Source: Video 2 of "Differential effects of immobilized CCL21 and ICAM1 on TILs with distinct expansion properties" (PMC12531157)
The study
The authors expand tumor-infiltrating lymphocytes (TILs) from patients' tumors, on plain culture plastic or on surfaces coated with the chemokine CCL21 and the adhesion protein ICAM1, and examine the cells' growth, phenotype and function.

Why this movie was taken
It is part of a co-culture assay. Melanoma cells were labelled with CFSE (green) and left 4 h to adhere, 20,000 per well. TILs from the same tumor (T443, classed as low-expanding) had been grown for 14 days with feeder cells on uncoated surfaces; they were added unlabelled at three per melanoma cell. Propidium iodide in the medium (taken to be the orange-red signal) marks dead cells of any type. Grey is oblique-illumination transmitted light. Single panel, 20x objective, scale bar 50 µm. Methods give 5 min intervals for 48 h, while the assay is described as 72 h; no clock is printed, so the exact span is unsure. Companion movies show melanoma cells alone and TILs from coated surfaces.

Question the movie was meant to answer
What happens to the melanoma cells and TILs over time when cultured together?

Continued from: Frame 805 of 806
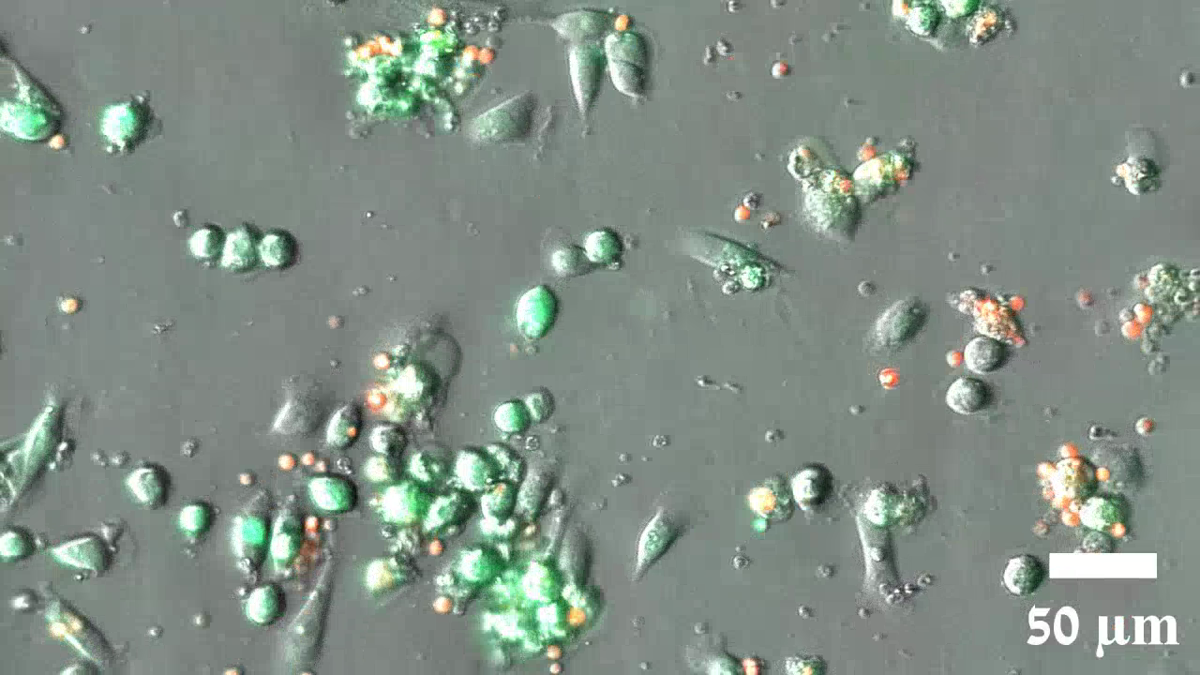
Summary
The melanoma cells behave as adhesive, contractile cells that repeatedly build and dismantle aggregates, while the TILs cause little visible killing. Times assume 5 min per frame, about 67 h in total. At the start, most targets are attached and CFSE-positive, and many small cells, probably TILs or feeders, are already propidium iodide-positive. Within the first 6 h a few unlabelled cells crawl and briefly touch targets, which survive. By about 12 h, the melanoma cells have exchanged neighbours, polarised and towed small bodies on thin processes. By 26 h, aggregates carry coats of small cells; around 26-28 h one arches around such cells, then closes. Between 41 and 50 h, thin processes link clusters, which then split, shift and rejoin. At 67 h, many melanoma cells remain attached, several in a large merged clump, and many hold little CFSE without taking up propidium iodide. Cell-covered area, including clustered small cells, stays near 44% to about 26 h, then falls to about 31%. Cohesion and cortical tension probably compete with traction on the plastic throughout. TIL killing would require recognition, sustained contact and a lethal signal; only contact is shown.

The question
Partly answered. The melanoma cells largely survive, move and aggregate; no wave of lysis appears (frames 1, 141, 313, 499, 805). Their expansion does look blunted: melanoma cells alone raise their covered area from about 28% to 43%, whereas here it declines. With TILs from the coated surface, targets instead collapse into CFSE-poor, propidium iodide-positive clumps among more numerous small cells, several of them elongated. Suspected injuries here mostly weakened when cells kept CFSE, crawled away, or their propidium iodide resolved into adherent bodies (frames 141, 335, 453, 567). Two late candidates remain (frames 705-805), with no TIL cause shown; the melanoma-alone movie also contains knobbly clusters and occasional propidium iodide-positive cells. Weak recognition, few live TILs, early non-lytic injury and rounding into clumps cannot be separated without target counts.

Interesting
1. Dead small cells accumulate on moving melanoma cells, and open ground holds fewer round small cells at the end. Some loose dead cells drift 40-75 µm per hour until caught; others are carried. Melanoma lines can engulf dead melanoma cells (PMC10453162), so engulfment here is plausible but a guess. Either could mimic TIL attack and bias overlap-based killing scores. Adding killed, labelled TILs and taking confocal sections would test this.

2. Small CFSE-positive spheres cross open space, one for about 180 µm (frames 221-273). I find no free ones in the melanoma-alone movie, so they may depend on TILs. T cells can take up melanoma membrane (PMC4324967), but these spheres are about 5 µm, always round, and dead cells drift similarly. I slightly favour drifting apoptotic fragments. CD3 and annexin V labelling would decide.

3. Many late melanoma cells are CFSE-poor yet exclude propidium iodide. The melanoma-alone movie fades at least as much, so division or dye turnover suffices and CFSE loss should not be read as killing. A nuclear reporter with lineage tracking and a caspase sensor would separate division from death.

